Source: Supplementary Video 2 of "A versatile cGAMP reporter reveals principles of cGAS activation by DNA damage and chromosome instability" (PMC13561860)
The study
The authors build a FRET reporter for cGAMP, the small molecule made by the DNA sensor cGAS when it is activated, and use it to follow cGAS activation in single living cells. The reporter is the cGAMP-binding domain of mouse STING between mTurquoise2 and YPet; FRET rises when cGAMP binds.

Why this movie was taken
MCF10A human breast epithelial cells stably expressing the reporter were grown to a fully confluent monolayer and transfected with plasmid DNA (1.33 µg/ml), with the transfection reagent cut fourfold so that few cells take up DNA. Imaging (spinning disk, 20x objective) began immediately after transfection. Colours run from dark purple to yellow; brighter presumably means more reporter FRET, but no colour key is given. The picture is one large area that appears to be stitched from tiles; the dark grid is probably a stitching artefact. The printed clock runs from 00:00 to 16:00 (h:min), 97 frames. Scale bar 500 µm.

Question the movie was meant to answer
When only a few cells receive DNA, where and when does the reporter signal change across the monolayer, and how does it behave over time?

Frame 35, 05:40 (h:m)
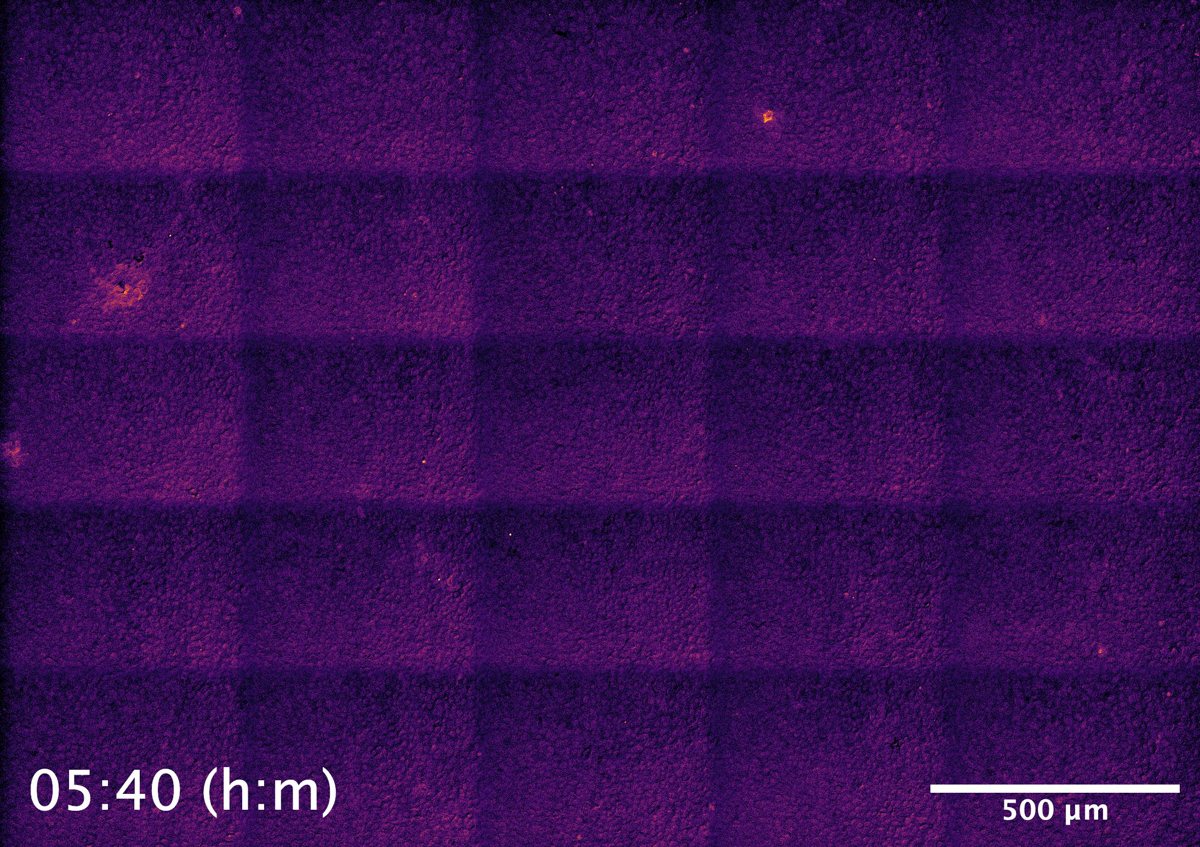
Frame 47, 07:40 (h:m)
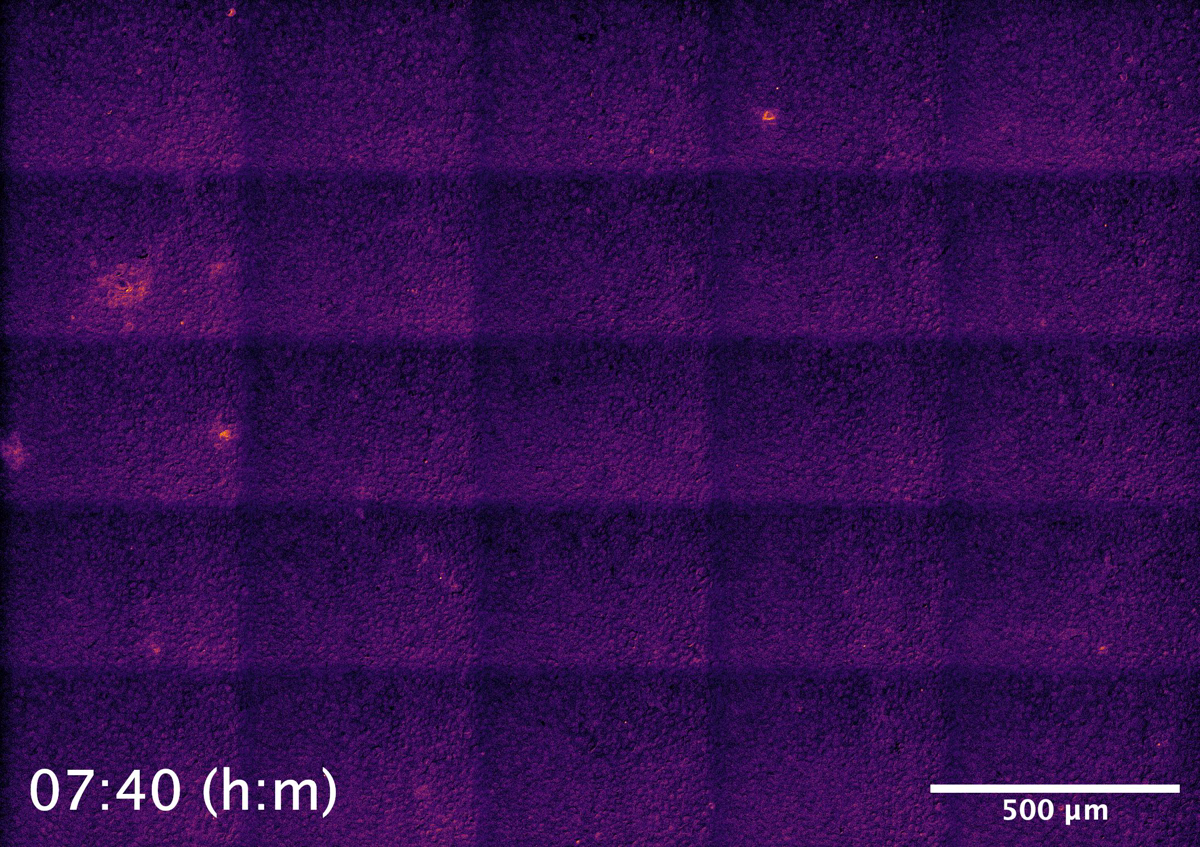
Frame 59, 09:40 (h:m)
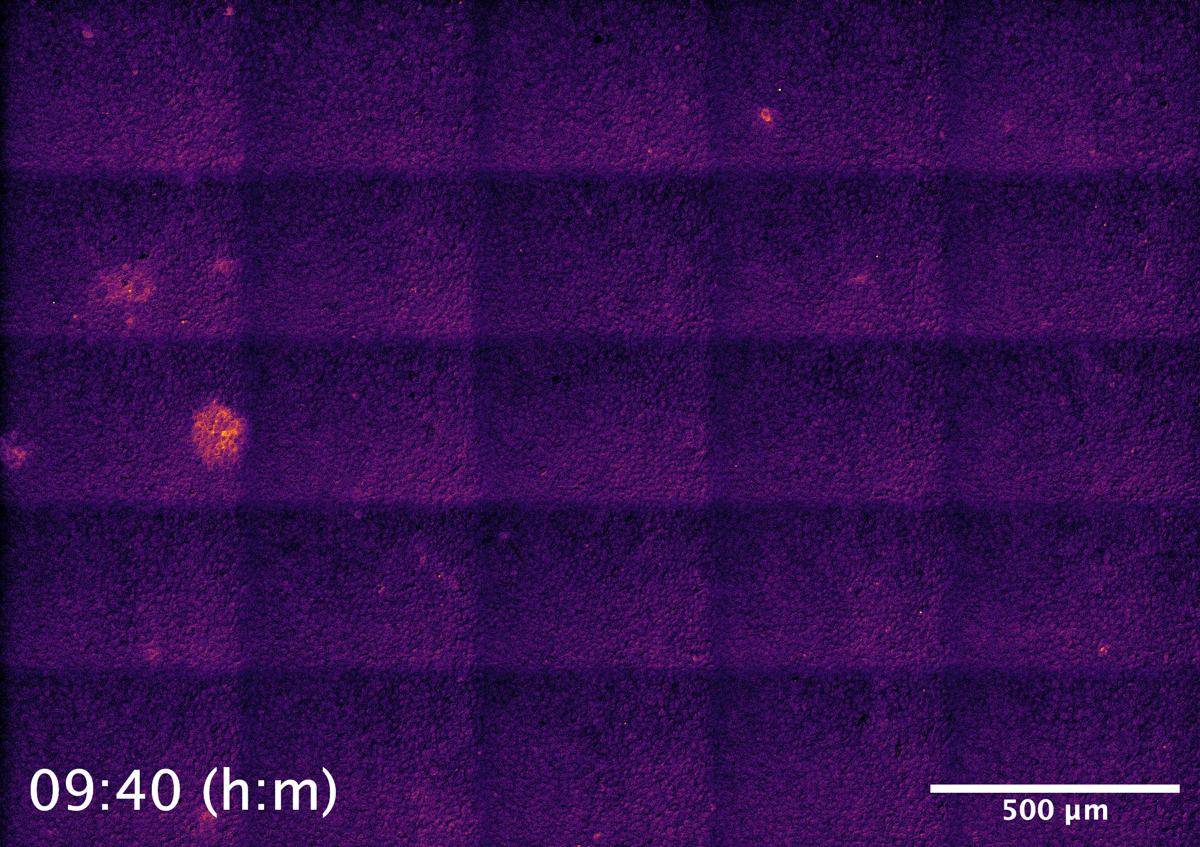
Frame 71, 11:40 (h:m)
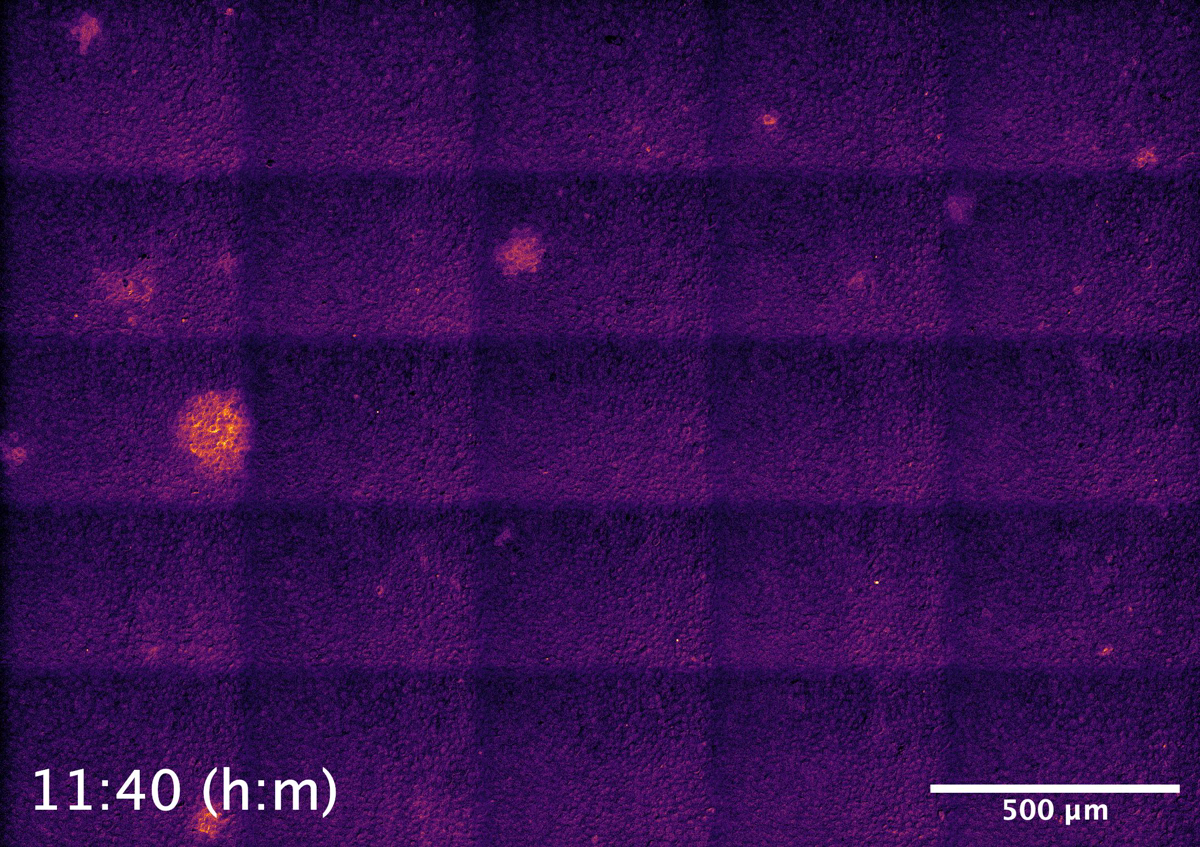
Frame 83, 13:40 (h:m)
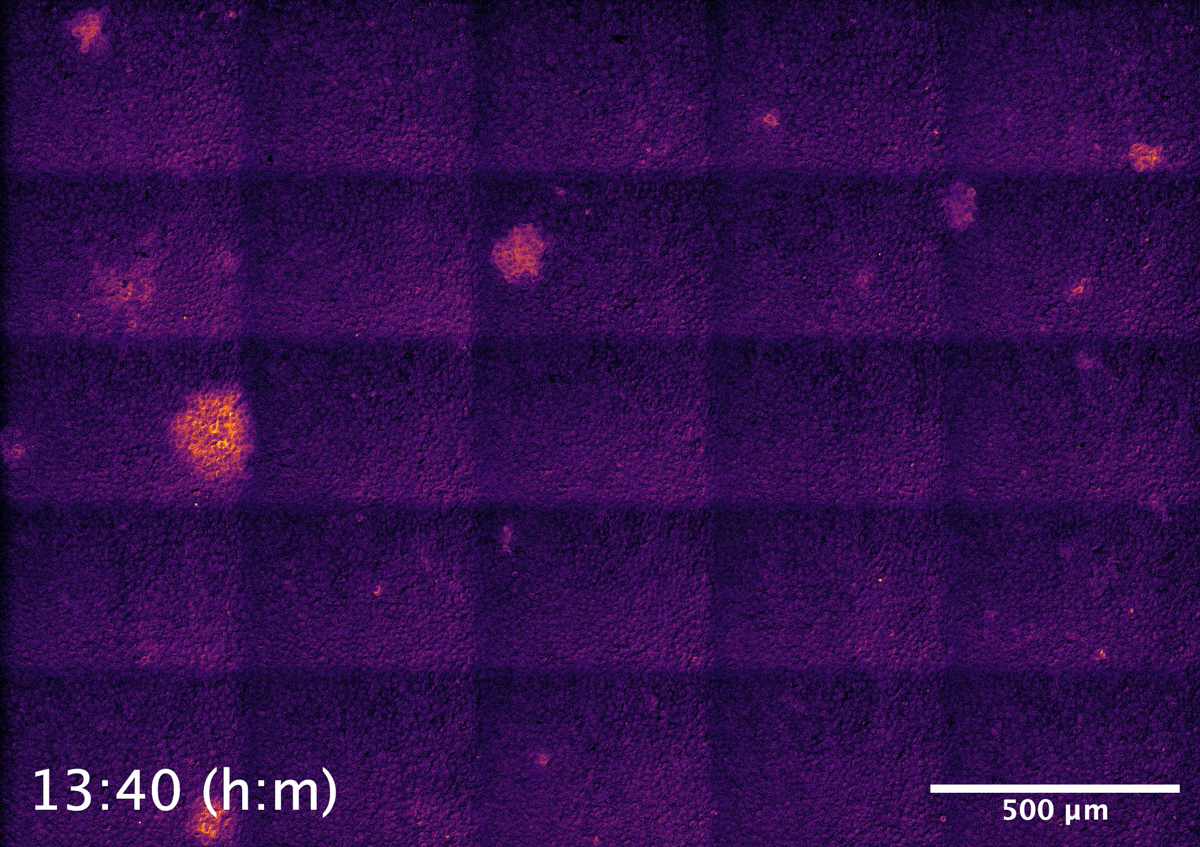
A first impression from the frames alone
A one-cell response grows into a contiguous island of dozens of high-FRET neighbours over hours. Seen: the reporter rises in a core of about one cell at 07:00-07:20. The rise then moves outward through touching cells, spanning about 110 by 140 µm by 09:40 and 165 by 190 µm by 13:40, with no bright cells scattered far ahead. Several other foci repeat this more weakly. Known: cGAMP can pass through connexin gap junctions in other cells. Inference: one DNA-positive cell supplies its neighbours, so the unit that responds to cytosolic DNA is a cell group rather than a cell. A cluster of cells that each took up DNA would not be expected to light in order from the centre out.

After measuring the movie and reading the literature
Danger signal spreads cell to cell from one spot
In a sheet of breast cells given a little foreign DNA, an alarm-molecule signal starts in about one cell and spreads through touching neighbours for about six hours before stalling, and the source paper itself reports, plots and tests this spread.

The movie cannot show which cell holds DNA, nor by what route the signal travels. No label or blocker is in any of the movies, so those two points rest on inference and on the source paper.

What it does show is clear. In quiet epithelium below the original cluster, nothing crosses threshold until frame 44 (07:10), when a spot about one cell wide appears. Signal then moves out through touching cells, spanning 123 x 151 µm at 09:40 and 188 x 218 µm at 13:40, slightly more than the reader's figures. Cells near the seed turn on at 7.3 h and those 105-120 µm away at 13.3 h. A fixed profile that merely brightened could mimic this, but the island's own normalised half-maximum radius grew from 18 to 78 µm, then stopped.

Six patches in the sheet reached 5,000 µm2. All six widened, five of six in centre-out order, and four of six from one detected spot. The order failure is probably a misplaced seed, since real growth there starts later, but it is not counted as a success.

Some results go against the broader claim. A single bright cell at top, as bright as the main island's core, kept its signal for 16 h with at most a faint halo. The original cluster was there at the first frame and did not expand appreciably. Of 39 new patches, 29 stayed below 1,300 µm2, though many are noise. So bright cells do not always recruit a group. The claim that the responding unit is a cell group is narrowed to those six islands, and to reporter signal, not downstream response.

Of three other movies opened, one repeats island growth: the DNA panel of Video 1, whose agonist panels light sheet-wide instead. Videos 3 and 4 have fields too small to test it.

Transfer of cGAMP from a small core is the best explanation. Gap junctions are the likely route because the paper reports that carbenoxolone largely abrogates spreading; the drug is not perfectly selective.

Novelty is settled by the source. It names this result in a section heading, cites this movie, plots the expansion, and reports stagnation and variability between events. Figure images were unavailable; the supplementary pages viewed show nothing on spreading. Independently, a STING-IRF3 biosensor showed outward spread at 10-20 µm/h over more than 150 µm, comparable with the early 20 µm/h here.

The observation is real, but it is the authors' own intended result.

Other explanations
1. Adjacent cells each took up DNA and lit in turn: about 0.04 as main cause. For: complexes can land in clumps; 2 of 6 islands had more than one detected starting spot. Against: centre-out order in 5 of 6 and steady widening in 6 of 6; the reported carbenoxolone effect. It may hold within a core.
2. cGAMP released and imported from medium, or a carbenoxolone-sensitive channel other than gap junctions: about 0.1 as the main route. For: carbenoxolone is not fully selective (established knowledge); extracellular routes exist in other cells (PMC6989113). Against: contact-bounded edge and near-zero signal at 140-200 µm. Untested here.
3. DNA or vesicles passed on: about 0.01; untested.
4. Artefact of threshold, seam, duplicated frames or saturation: under 0.01. Normalised widening, several thresholds, crossing of a tile seam and a second movie speak against it.

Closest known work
PMC13561860 (source, passages opened): same movie, same finding, same gap-junction explanation.
PMC11962129 (SIRF biosensor, EMBO J 2025, passages opened), nearest independent paper: wave of activation spreading outward 10-20 µm/h from cGAS-expressing HEK293T cells, under 5 µm/h into HeLa, spread over more than 150 µm, and plasmid-negative neighbours responding about 2 h later. Same: live centre-out bystander spread at similar speed. Differs: reads STING-IRF3, in HEK/HeLa co-culture, not cGAMP in a confluent MCF10A sheet.
PMC6989113 (passages opened): connexin-dependent cGAMP transfer from epithelial cells to macrophages, reduced by carbenoxolone and by connexin 43/45 knockdown. Differs: co-culture endpoint assays, different receivers, no spatial spread in the passages read.
PMC4142317 (Ablasser 2013): could not be opened; known from its title and from papers citing it.
Left as new: nothing beyond the quantitative detail in novel_case.

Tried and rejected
A brightening fixed profile, seam, saturation or duplicate frames as the cause: rejected. Cell counting by autocorrelation: failed. First scale bar wrong and first box for the original cluster wrong: discarded; the cluster was remeasured in a check. The pixel-shuffle null in a check ignores spatial correlation and is not relied on; widening of each island's own profile replaces it. Reading the responding unit as always a cell group: rejected as too broad. A sub-cell bright dot at the centre of focus 1 from frame 59 could be a transfection complex or debris; seen in one island examined closely and not pursued.

